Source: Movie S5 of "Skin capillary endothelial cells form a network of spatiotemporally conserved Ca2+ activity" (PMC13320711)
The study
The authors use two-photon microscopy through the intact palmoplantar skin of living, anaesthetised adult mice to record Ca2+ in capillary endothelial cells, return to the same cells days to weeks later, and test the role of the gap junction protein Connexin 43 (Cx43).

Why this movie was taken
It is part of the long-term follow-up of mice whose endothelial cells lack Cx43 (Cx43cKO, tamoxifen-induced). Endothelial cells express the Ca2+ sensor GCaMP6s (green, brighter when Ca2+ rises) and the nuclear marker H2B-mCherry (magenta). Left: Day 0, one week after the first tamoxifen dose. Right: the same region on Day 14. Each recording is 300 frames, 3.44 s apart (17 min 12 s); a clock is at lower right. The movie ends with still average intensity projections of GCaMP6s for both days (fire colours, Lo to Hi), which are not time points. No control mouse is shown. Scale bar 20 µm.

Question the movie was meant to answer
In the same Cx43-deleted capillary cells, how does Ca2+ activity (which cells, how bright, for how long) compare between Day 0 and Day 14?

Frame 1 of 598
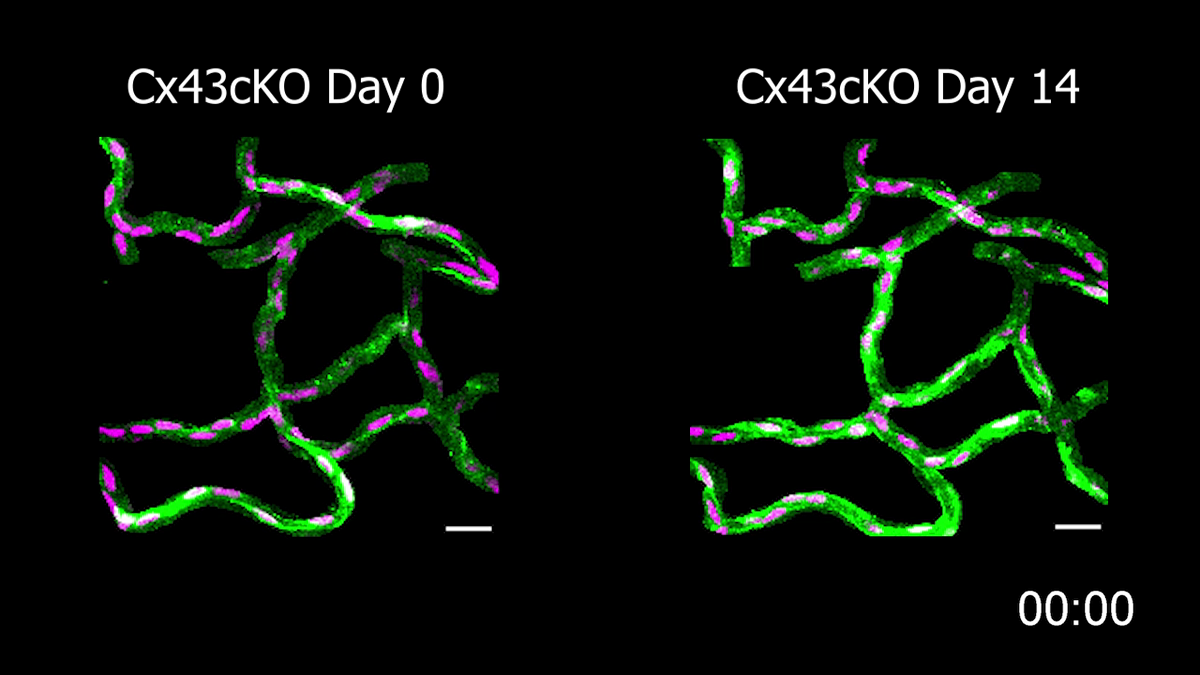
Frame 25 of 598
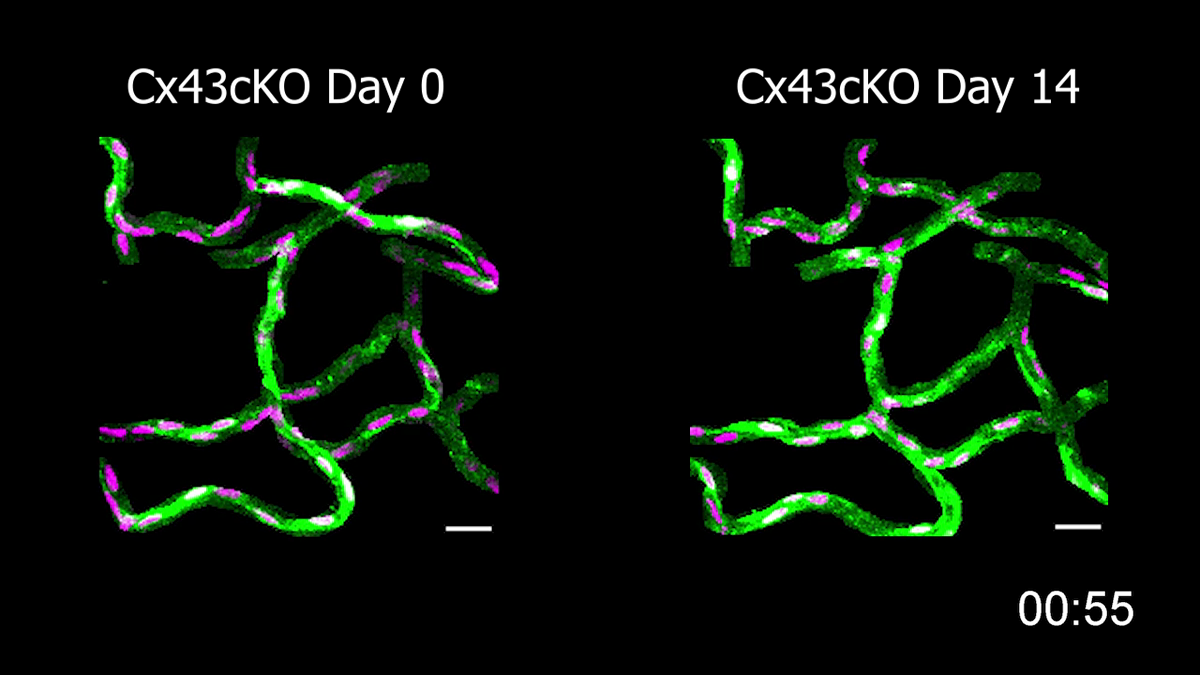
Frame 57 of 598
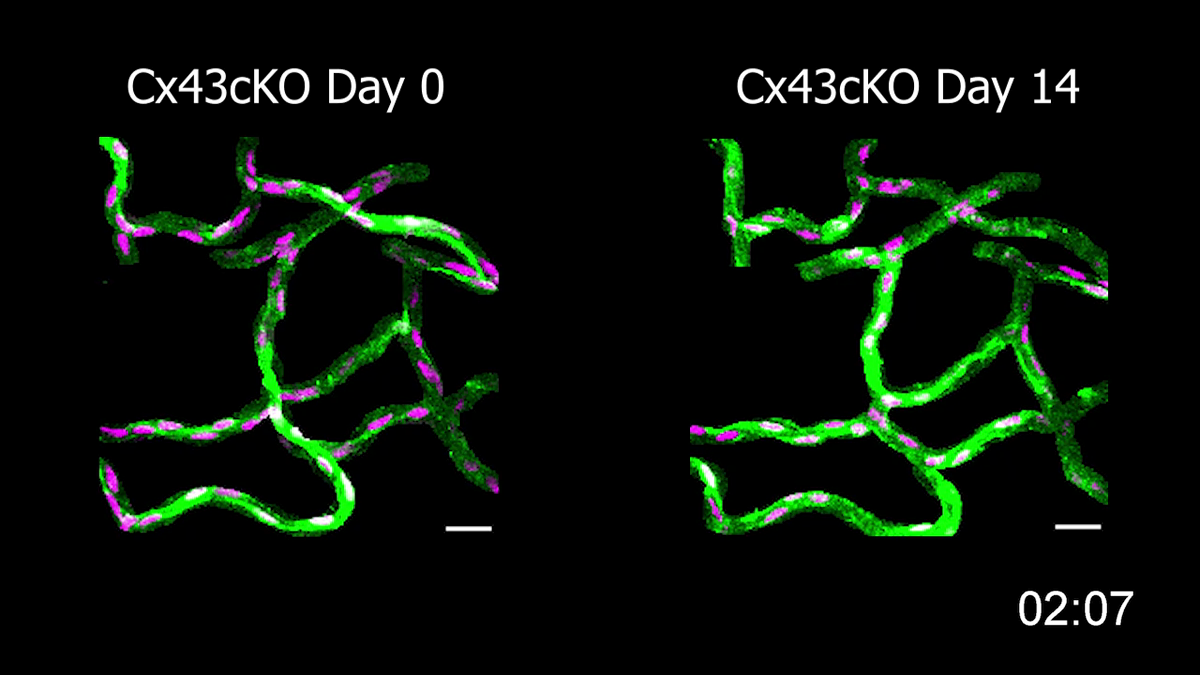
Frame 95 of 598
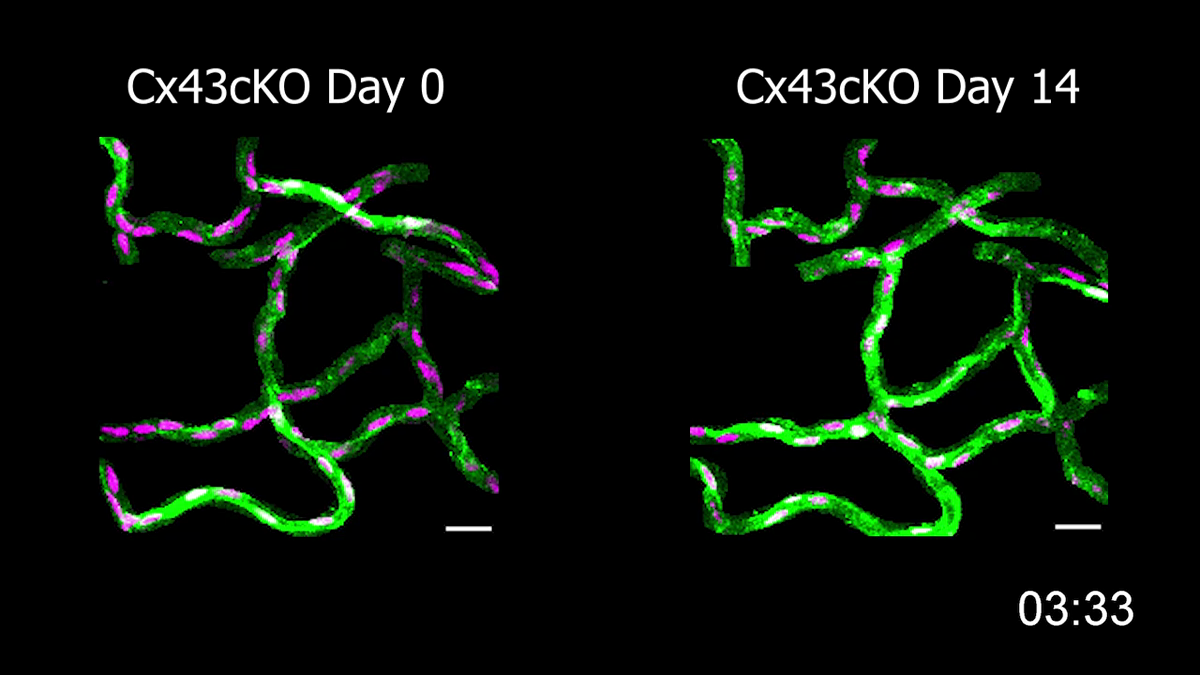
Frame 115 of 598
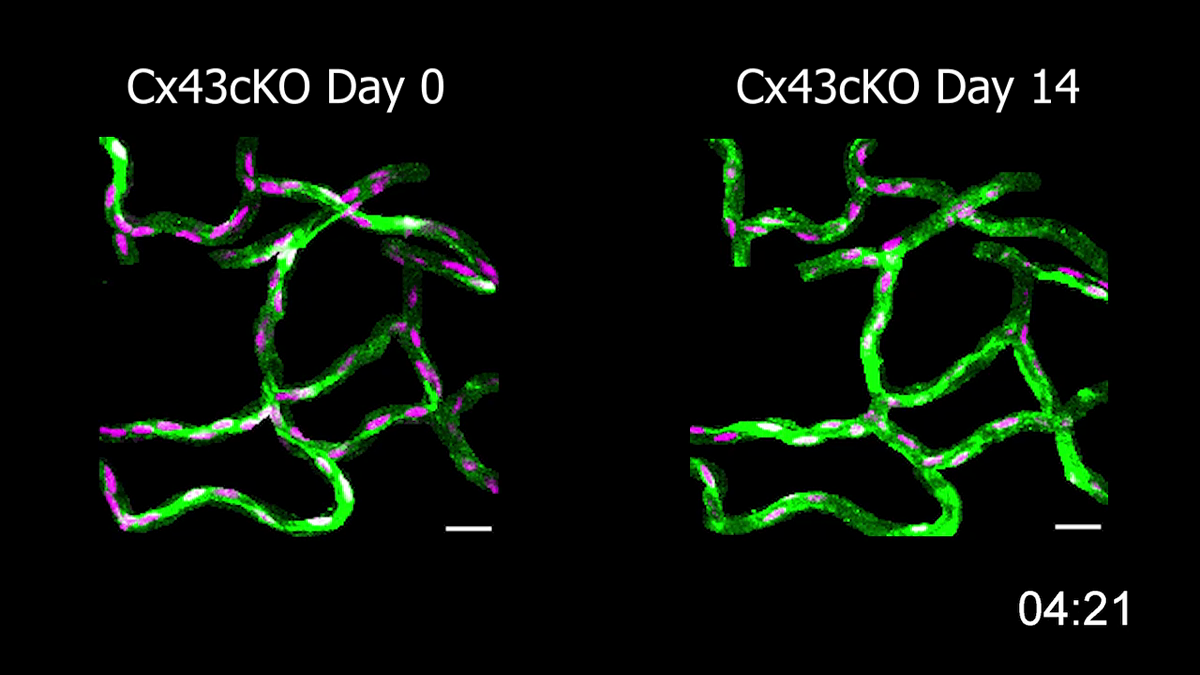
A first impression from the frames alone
Gained plateaus form one connected subnetwork rather than scattered cells. The final averages show that the largest Day 14 gains lie in branches that join one another around the lower junction, whereas the upper capillary and the middle of the loop lose signal. If each cell switched independently, gains should be scattered. Clustering suggests that a local factor, such as rerouted flow, a shared paracrine source, residual coupling or mosaic recombination in related cells, decides which cells enter the plateau. A tilted imaging plane could also produce a regional pattern.

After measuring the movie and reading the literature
Newly bright capillary cells favour one region
In one patch of mouse skin capillaries lacking Connexin 43, cells that became constantly calcium-bright over two weeks lay mostly in one half of the field, but they did not form one connected group, most had started out brighter, and one normal mouse also showed neighbouring cells changing alike.

The first reader saw Day 14 plateaus gathered around the lower junction and proposed that a local factor recruits connected cells. I registered both days onto one vessel map, read GCaMP in nuclear regions, and tested spatial pattern along the vessels by label permutation.

The strong claim fails. The 15 largest gainers break into as many graph pieces as randomly chosen cells (10 vs 10.2). With nuclei matched on both days, raw change is not clustered in any of 12 tests; only fixed Day 0 regions show it (I=0.24, p=0.017).

A weaker claim holds. Ca2+ level rose in 45 of 56 regions, Day 14 level is patchy beyond chance, and the upper capillary and bottom loop contain the largest losses. The paper maps this same field cell by cell (Fig. 2I). In my transcription, 20 of 45 eligible cells gained persistence: 13 of 18 in the lower half and 7 of 27 in the upper.

Why there? A Day 0 persistent neighbour did not raise the chance of gaining (12/27 vs 8/18), which argues against spread by contact. Gained cells were already brighter on Day 0 (78 vs 48). Once Day 0 brightness and position are modelled, no neighbour similarity is left, but position still adds to brightness (p=0.003 for the lower half), so an unexplained regional bias remains.

Cx43 loss is not needed for neighbours to change alike. In the one control 14-day movie, change is clustered with fixed regions (I=0.48) and in 6 of 6 matched settings at 25 µm. Clustering therefore cannot by itself point to residual coupling, flow or mosaic deletion.

Imaging is only partly cleared. The nuclear label lost about 55% during the Day 14 recording and none on Day 0, so acquisition or focus differed. Early red shows no lower/upper difference and gain does not track it in matched nuclei, yet any absolute cut-off, such as the MFI 170 used for persistence, is weakened.

The paper reports that persistent clusters grow (3.85 to 6.73 cells), plots the map and shows four adjacent gained cells. I found no spatial null test there. Clusters of like-behaving endothelial cells are known in arteries.

Seen: a broad rise on an already patchy plexus, with a regional bias, in one field of one mouse. Untested: its cause. That needs several fields, raw z-stacks, flow per segment and a Cx43 stain.

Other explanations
1. Regional environment (flow, mural cells, arteriolar side) as main cause, about 22%. For: lower-half bias survives Day 0 brightness (p=0.003); more fast-flow vessels in cKO (SI Fig. S6E). Against: mean change is similar in the two halves (47.7 vs 36.4, p=0.58); halves chosen after seeing the data. Needed test, flow per segment on both days: cannot be run.
2. Depth, tilt or settings artefact, about 13%. For: H2B-mCherry lost about 55% during Day 14 (153.5 to 69.4) and none on Day 0 (157.6 to 157.0), so acquisition or focus differed; the fixed-ROI red ratio correlates with gain (r=0.50) and is itself autocorrelated (p=0.027; p=0.04 in matched nuclei). Against: red ratio is equal in the two halves (-0.85 vs -0.83); in matched nuclei gain does not track red ratio (rho 0.13, p=0.48) or bleaching (rho 0.28, p=0.11), and bleaching is not spatially structured (p=0.43). Adjusting for red leaves fixed-ROI clustering (I=0.28, p=0.007) but not matched clustering (p=0.31). Depth stacks: not available.
3. Spread by contact from persistent cells (residual coupling or short-range paracrine), about 8%. Against: gain rate with a Day 0 persistent neighbour 8/17, 12/27, 12/29; without 12/28, 8/18, 8/16 (three cut-offs). Neighbour trace correlation is similar in control and cKO.
4. Mosaic or clonal recombination, about 2%. Cx43 staining per cell is needed and cannot be run; bulk Cx43 transcript in sorted cKO ECs is near zero (SI Fig. S3A).

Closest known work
PMC13320711 (source, opened): nearest. Same field and cells; maps gained cells and reports cluster growth. Left over: the null tests and the control comparison, which weaken the finding rather than extend it.
PMC12393453 (preprint, opened by search words): same cluster-size statement.
PMC4836367 (Wilson 2016, opened by search words): nearest independent result. In intact pressurized arteries, endothelial cells of like ACh sensitivity have more like neighbours. Same: like-behaving neighbours. Differs: artery, agonist-evoked, no gene deletion, no follow-up over weeks.
PMC9170162 (opened by search words): ACh- and histamine-sensitive endothelial cells sit in separate, reproducible clusters in mesenteric artery. Same differences.
PMC12621180 (abstract opening only): endothelial organisation and agonist-specific Ca2+ in arteries and veins.

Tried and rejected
Connected-component tests of top gainers: chance level. Contact spread from Day 0 persistent cells: no effect. Focus, depth or bleaching as the regional cause: not supported in matched nuclei but not excluded. Overlap of light from adjacent cells: repeated at 20-45 µm; fixed-ROI clustering stayed, matched raw change was not clustered. Same strict matching in the control: clustering at 25 µm stayed in 6 of 6 settings, at 20-45 µm p 0.011-0.10. Scale bars in the S4 test: none kept in the control; in cKO the static bright pixels are at vessel rows and are most likely saturated plateaus. Repeated frames are video padding and were removed (297 of 300 time points kept).

